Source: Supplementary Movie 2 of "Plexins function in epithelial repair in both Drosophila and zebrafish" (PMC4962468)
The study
The authors wound the wing imaginal disc, an epithelium inside the third-instar Drosophila larva that later forms the adult wing, and test which genes affect its repair. The disc is injured in place by pressing on the larval cuticle with a tungsten needle, without opening the cuticle.

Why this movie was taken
It is part of the basic description of the early period after wounding. The larva (nub-gal4/UAS-GCaMP3; UAS-RFP/+) has no repair gene knocked down. The wing pouch expresses the calcium sensor GCaMP3, brighter when intracellular calcium rises; RFP was used to find the pouch for wounding. Immediately after injury the larva was immobilised under a coverslip and filmed live with a fluorescence stereomicroscope. Single grey panel, taken to be GCaMP3 fluorescence. One image every 10 s, 120 frames; printed clock runs from 0 to 1190 sec. The wounding itself is before the first frame. No scale bar is printed; the wound position is not marked.

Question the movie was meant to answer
Does intracellular calcium in the wing pouch change after wounding and, if so, where and over what time?

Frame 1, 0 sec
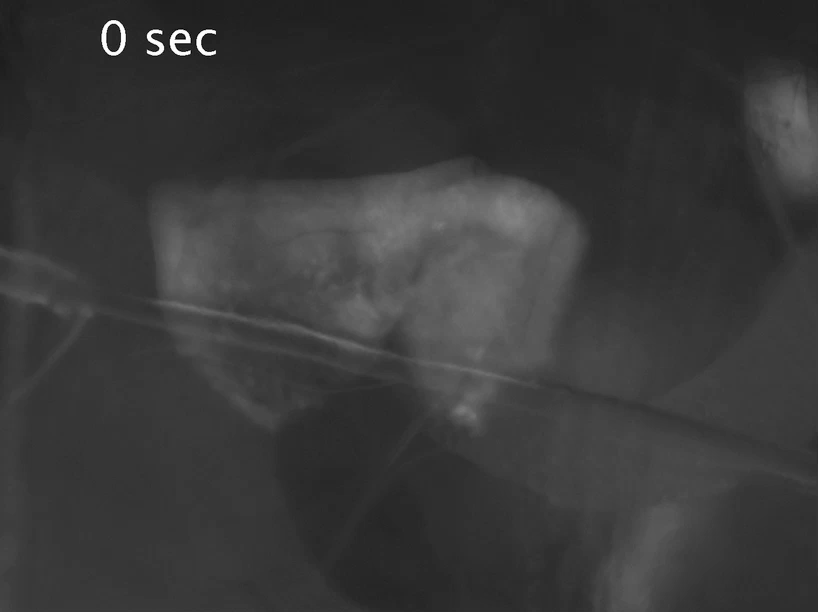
The wing pouch is the patch of disc epithelium that will become the wing blade, a folded sheet of tall, tightly packed columnar cells beneath a thin squamous peripodial layer, here still inside the living larva. Its cells normally keep cytosolic calcium very low by pumping it out or into the ER, and gap junctions link neighbours so that ions and small messengers such as IP3 can pass between them. In other wounded epithelia, calcium enters through torn membranes, and damage signals then release ER stores in intact cells further away. The experiment asks whether pouch cells, their repair genes untouched, do something similar.

Seconds or more after the needle press, the pouch shows only modest, uneven GCaMP3 signal, with no obvious front of high calcium. Its upper margin and a few small spots are brighter, including one at the lower tip, but folded or thicker tissue could add signal there as well as raised calcium. The pouch is split by a dark cleft, with mottled tissue beside it; this may be the damaged region, or simply a fold. The strands crossing it are probably tracheae. Because injury preceded filming, this is not an unwounded baseline, and any very early calcium pulse would have been missed.

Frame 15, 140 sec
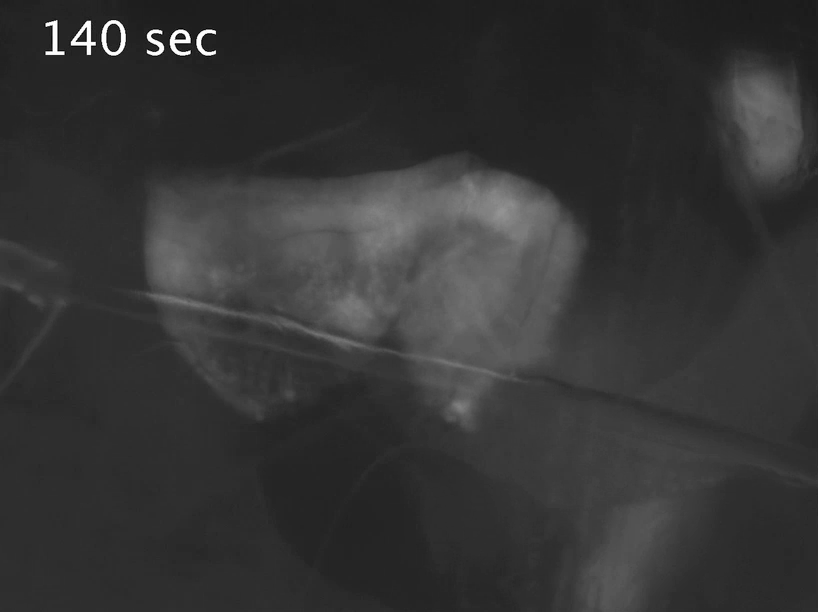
The pouch cells begin to raise GCaMP3 signal slowly in this interval, so calcium is probably climbing. From about 60-80 sec the brighter margin gains signal, most on the lobe that ends in the lower tip, where it is about 13% brighter by 140 sec. A patch beside the cleft gains about 8%. The glow of the surrounding larva falls by some 15% over the same time, so the pouch rises against a dimming background, which also suggests the gain is not brighter illumination.

No front crosses the epithelium, and the lower-tip cells hardly change. The tracheae and a few points along the lower edge of the other lobe also become more distinct, so better focus contributes, and those points need not be single cells taking up calcium.

A climb over tens of seconds is unlike the fast flash of embryonic and notal wounds. In struck wing discs, a strong local calcium rise comes first, and slow IP3-receptor-dependent waves, taking minutes to spread, can follow within 30 min (PMC4980486). An earlier flash here would have been missed. The cleft has not visibly narrowed.

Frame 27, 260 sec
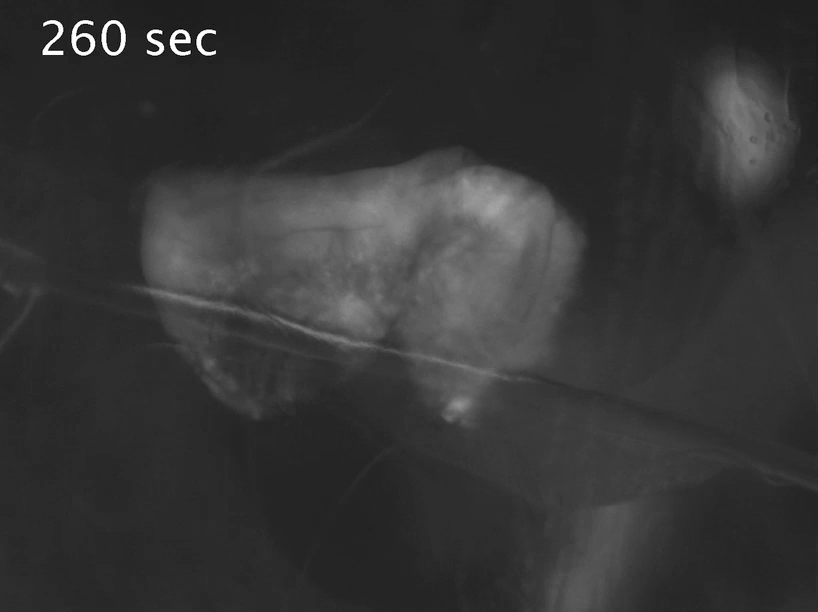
Pouch cells in both lobes keep raising their GCaMP3 signal, so the climb is now broad rather than confined to one spot. Between 140 and 260 sec the margin of the tip-bearing lobe, the patch beside the cleft, the tissue around the larger lobe's long fold and the lower-tip cells each gain roughly 10%, while the surrounding larva no longer dims much. This suggests calcium release or entry exceeding removal by ER and plasma-membrane pumps in many cells at once.

The rise is staggered but shows no steady direction across the sheet: the margin of the tip-bearing lobe and the cleft patch lead, and tissue by the fold follows. Separate groups of cells may therefore be responding, although a diffusing damage signal or IP3 passing through gap junctions could also produce such delays.

The lower-tip cells are brightening, not merely staying bright, so fixed thickness alone does not explain them. Tracheae and folds sharpen as well, and improved focus must exaggerate the small bright patches. The cleft does not visibly narrow.

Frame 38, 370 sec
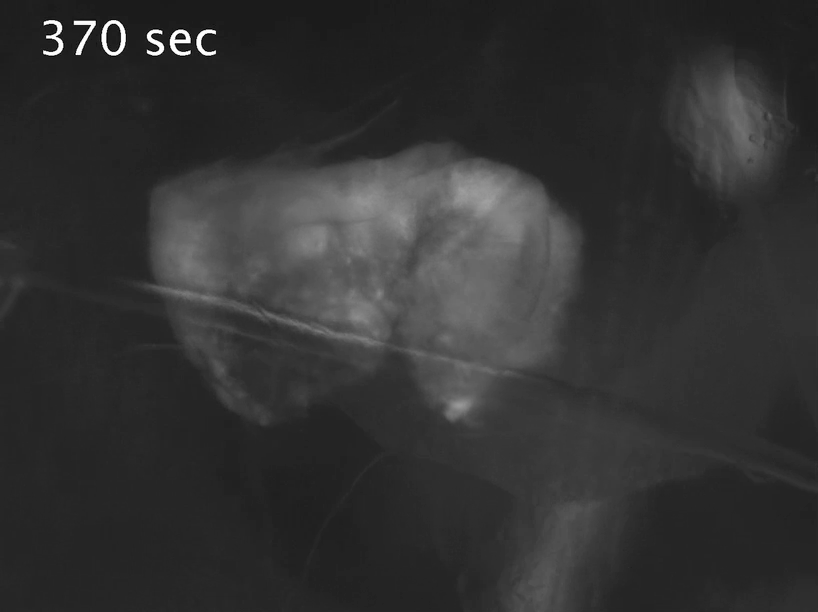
The pouch cells bring their slow GCaMP3 rise to its peak. Averaged over the pouch, signal is highest at about 340 sec, some 11% above the first frame even though the surrounding larva has dimmed by about a quarter. If this is calcium, pumping now begins to balance release and entry.

The balance comes at different times in different places. The margin of the tip-bearing lobe and the patch beside the cleft have levelled off, while cells just below the larger lobe's long fold, already rising slowly before, climb faster from about 300 sec into a compact patch by 360 sec. Cells above that fold and at the lobe's far end also gain. Pouch cells are only a few micrometres wide, so each patch likely holds many cells, perhaps sharing IP3 or calcium through gap junctions.

Several bright patches now border the dark, mottled tissue between fold and cleft, as cells around damage might, but nothing marks that tissue as the wound. The fold patch gains sharp edges as the tissue moves, so focus adds to its brightness. No front joins the patches, and the cleft does not clearly close.

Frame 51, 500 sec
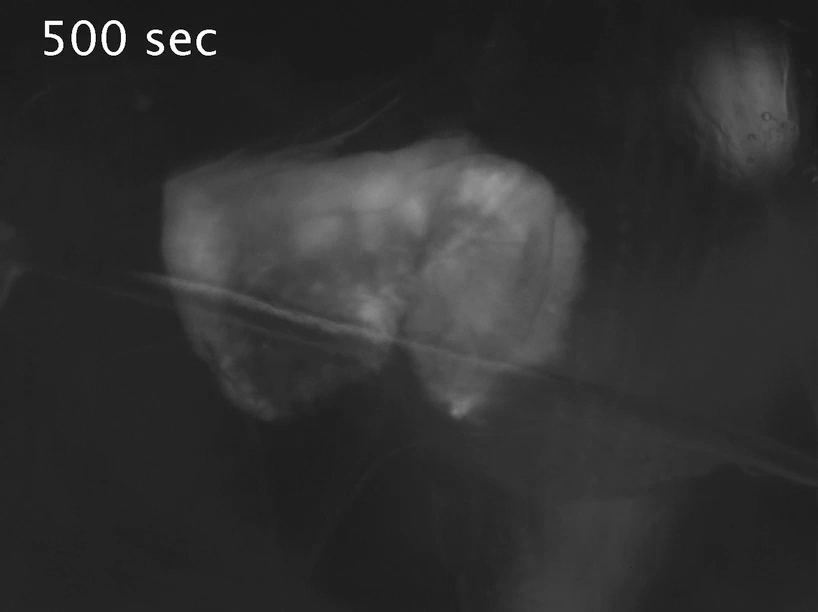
The pouch passes its peak, and some cells begin to lose GCaMP3 signal while others hold it. The cells beside the cleft, on the larger lobe's side where a trachea crosses, do not start a new rise: their brightest part stays at nearly the level reached by 260-350 sec and merely stands out as neighbouring tissue dims. The tissue above the long fold also holds high, while the patch below the fold loses nearly a tenth. A plateau lasting minutes would need continued entry or repeated IP3-driven release, because pumps would normally clear a single release faster.

The lower-tip cells dim by roughly a sixth, mostly between 400 and 500 sec. Falling calcium could do this, but the larva twitches repeatedly from about 450 to 520 sec, the trachea blurs at 500 sec, and the tip may simply leave focus.

The larger lobe's far margin shifts inward by about 3% of the pouch's length during these twitches, so larval movement or compression explains it at least as well as contraction of the epithelium. No front joins the bright patches, and the cleft does not visibly close.

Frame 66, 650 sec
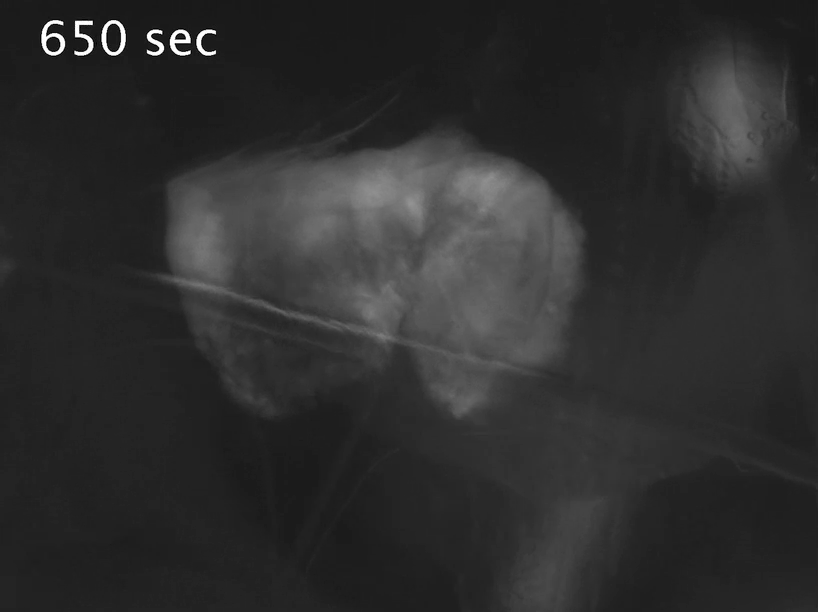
The cells beside the cleft now probably begin to lower their calcium. After a plateau of about four to five minutes, their GCaMP3 signal starts down near 550 sec and the brightest part is about 12% lower by 650 sec, twice the fractional dimming of the surrounding larva. A slow fall would fit pumps gradually outpacing a weakening release or entry. Tilting of the folded tissue could contribute, although the trachea crossing the patch remains sharp.

The decline is not shared by the whole pouch. The bulk of the tip-bearing lobe and the lower-tip cells dim modestly, which weakens the idea of a constant leak at the tip, while the tissue above the long fold and the larger lobe's far end keep nearly the same signal. The patch below the fold persists but blurs into its surroundings.

This uneven return fits local control of release, entry and pumping, but also bleaching and refolding acting unequally. No front links the regions, and the cleft does not visibly narrow.

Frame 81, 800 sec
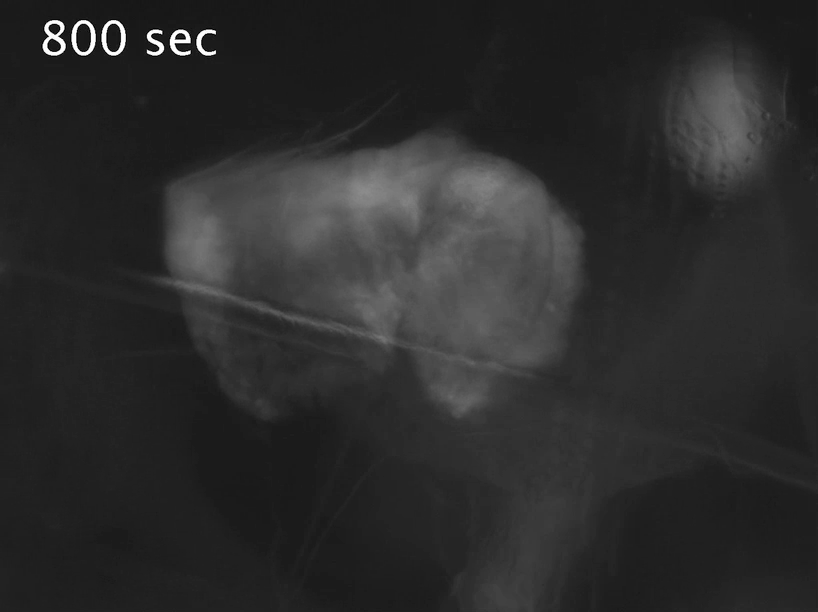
The pouch cells start no new calcium rise in this interval, and part of the tissue continues its slow decline. The patch beside the cleft loses a further 6-9%, the bright wedge at the cleft's inner end dims by about a tenth, and the tip-bearing lobe also drifts down. Along the cleft there is no rebound over 150 sec. If the earlier signal was calcium, it was one slow episode up to now, not a regular oscillation with a period of a minute or two.

The surrounding larva dims by about 7% as well, so bleaching could account for much of this fall and I would not read it simply as calcium clearance. The larger lobe's far end and the tissue above the long fold stay nearly constant under the same light, however, so the decline is not uniform. Their persistence suits thick or folded tissue at least as well as sustained calcium.

The organ beneath the pouch shifts back and forth, so the larva still moves internally. The cleft shows no clear closure.

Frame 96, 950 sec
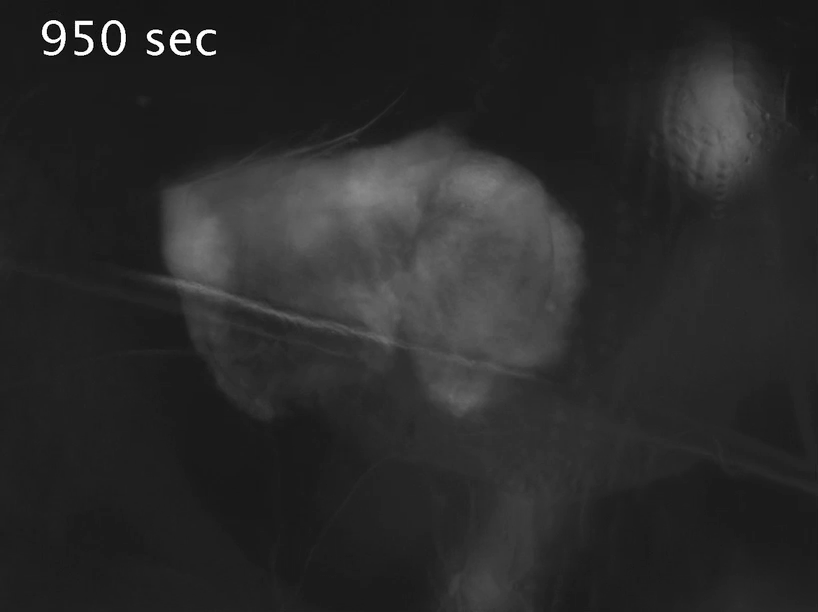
The pouch cells start no new calcium rise for a second interval of 150 sec, and no front crosses the sheet. GCaMP3 beside the cleft falls another 6% without rebounding, and the bright wedge at the cleft's inner end fades by about a tenth until it barely stands out. The cells along the cleft may thus be returning toward resting calcium, but the surrounding larva dims by a similar fraction, so bleaching or slow tilting of the cleft's edge would look much the same.

The larger lobe's far end holds its signal and the lower-tip cells lose only a few percent. Such steady levels for minutes favour thick or folded tissue, or uneven reporter expression, over active signalling, although a balanced leak and pumping could look the same.

The fine tracheae below the pouch appear and disappear as the larva moves internally, while the pouch keeps its outline. The cleft does not visibly narrow. In other work, disc wounds take hours to close, so this neither shows that repair has failed nor identifies the cleft as the wound.

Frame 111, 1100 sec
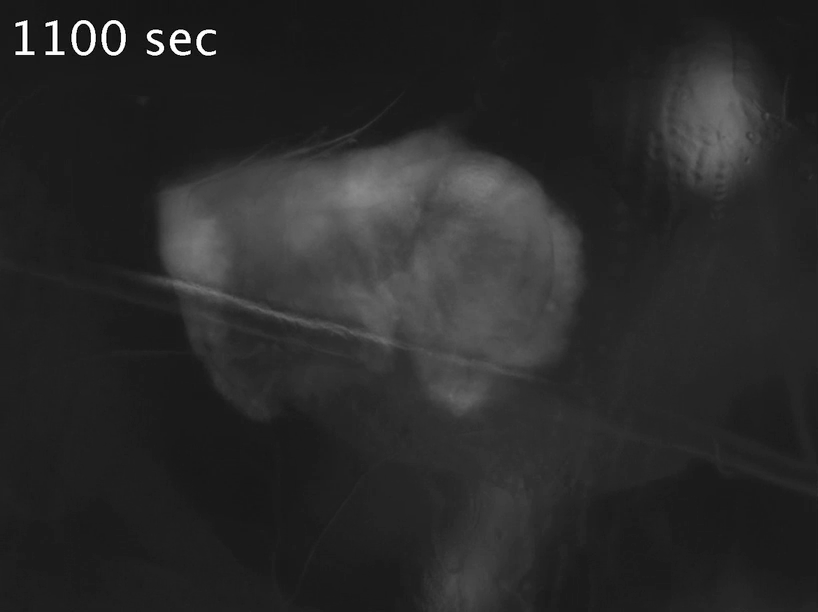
The pouch cells remain quiet for a third interval of 150 sec: no new patch of GCaMP3 appears, no front crosses the epithelium, and the cells beside the cleft show no second rise. Their decline has almost levelled off, with only a percent or two lost since 950 sec. If the earlier signal was calcium, the release or entry behind it has probably weakened until pumps hold the cells near a steady level. Slower oscillations, with periods of many minutes, are not excluded.

The larger lobe's far end and the lower-tip cells stay about as bright as before. Only the tissue at the cleft's inner end still dims a little, and bleaching or a small tilt could account for that. The levelling occurs in the surrounding larva too, so part of the apparent approach to rest may be bleaching slowing down.

A fine trachea below the pouch comes into view and fades again while the organ beneath shifts, so the larva still moves internally without disturbing the pouch's overall pattern. The cleft does not visibly narrow.

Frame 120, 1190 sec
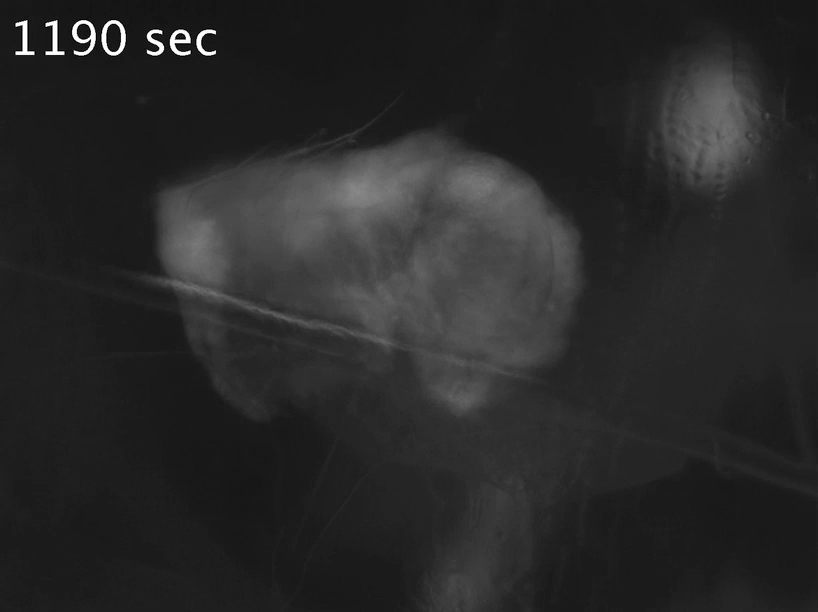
The pouch cells end the film without a new calcium response: over these last 90 sec GCaMP3 keeps the same pattern, with no new patch, no front and no rebound beside the cleft. The lower-tip cells and the larger lobe's far end stay nearly steady. Only fine tracheae below the pouch come and go, as the larva moves internally.

Across the whole film, the best candidate for calcium signalling is one slow, broad rise in the pouch. It begins after about a minute, peaks near 340 sec and is strongest in patches along the margin, beside the cleft and around the long fold. The patches reach their heights at different times and decline unevenly: those beside the cleft and on the tip-bearing lobe fall over many minutes, while the far end and the tissue above the fold stay bright. Groups of pouch cells may therefore raise calcium without a clear wave passing between them.

Focus improves during the rise and bleaching probably adds to the fall, so the true calcium change is uncertain. A fast wave before filming remains possible, and without a pre-wound baseline or a marked wound the rise cannot be firmly tied to injury. The cleft does not visibly close.

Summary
Pouch cells keep cytosolic calcium low with pumps, and gap junctions let calcium and IP3 pass between neighbours. In struck wing discs, a strong local calcium rise is followed in many cases by a slow wave that needs IP3 receptors, SERCA and innexin 2 (PMC4980486). Here the larva was wounded before filming. From about 60-80 sec GCaMP3 signal climbed slowly over much of the pouch, with the mean peaking near 340 sec about 11% above the first frame, although the surrounding larva dimmed by about a quarter. The margin of the tip-bearing lobe and the patch beside the cleft led; tissue around the larger lobe's long fold followed, with a compact patch below it by 360 sec. No front with a steady direction joined them. The cleft patch held until about 550 sec, then fell with the tip-bearing lobe and levelled off by about 950-1100 sec. The larger lobe's far end and the tissue above the fold stayed bright. Focus sharpened during the rise, the larva twitched around 450-520 sec, and bleaching probably contributed to the fall. The cleft did not clearly close.

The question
The movie answers it partly. GCaMP3 signal in the pouch does change, rising over about five minutes and declining unevenly afterwards, and a slow calcium response is a plausible cause. The frames from 60 to 260 sec show the rise, those from 300 to 370 sec its peak and the late patch below the fold, and those from 550 to 950 sec the fall beside the cleft. The background dims while the pouch brightens, which argues against brighter illumination, but a neighbouring organ also brightens and dims as it moves, so focus and tilt explain an unknown share. The brightest patches border dark, mottled tissue between fold and cleft, which might be the damage, but the wound is unmarked. Without a pre-wound baseline, an unwounded control or a wound mark, the movie does not show that injury caused the rise. A wave before the first frame cannot be excluded.

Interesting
The rise takes minutes and reaches its height at different times in separate patches. This pace resembles the slow calcium waves of struck discs more than an embryonic wound flash, yet no front is resolved. Cells may respond in groups to a diffusing damage signal or to strain. I have low to moderate confidence. Confocal imaging of GCaMP as a ratio to the RFP these larvae already carry, plus knockdown of the IP3 receptor or innexin 2, would test this.

The larger lobe's far end stays bright to the end, while its margin moves inward by a few percent of the pouch's length around 400-650 sec and then partly returns. Sustained calcium could accompany actomyosin contraction, but the shift coincides with larval twitches, and bunching or tilt would look alike. Confidence is low. Imaging myosin and membranes in three dimensions, with and without wounding, would distinguish them.

The cells at the lower tip brighten until about 350 sec and lose most of that gain by 500 sec. They might be damaged cells that leak, then reseal and recover, or lose reporter as they die, or simply tissue passing through focus. Confidence is low. A membrane-impermeant dye, added before and after, would show leakage and resealing.

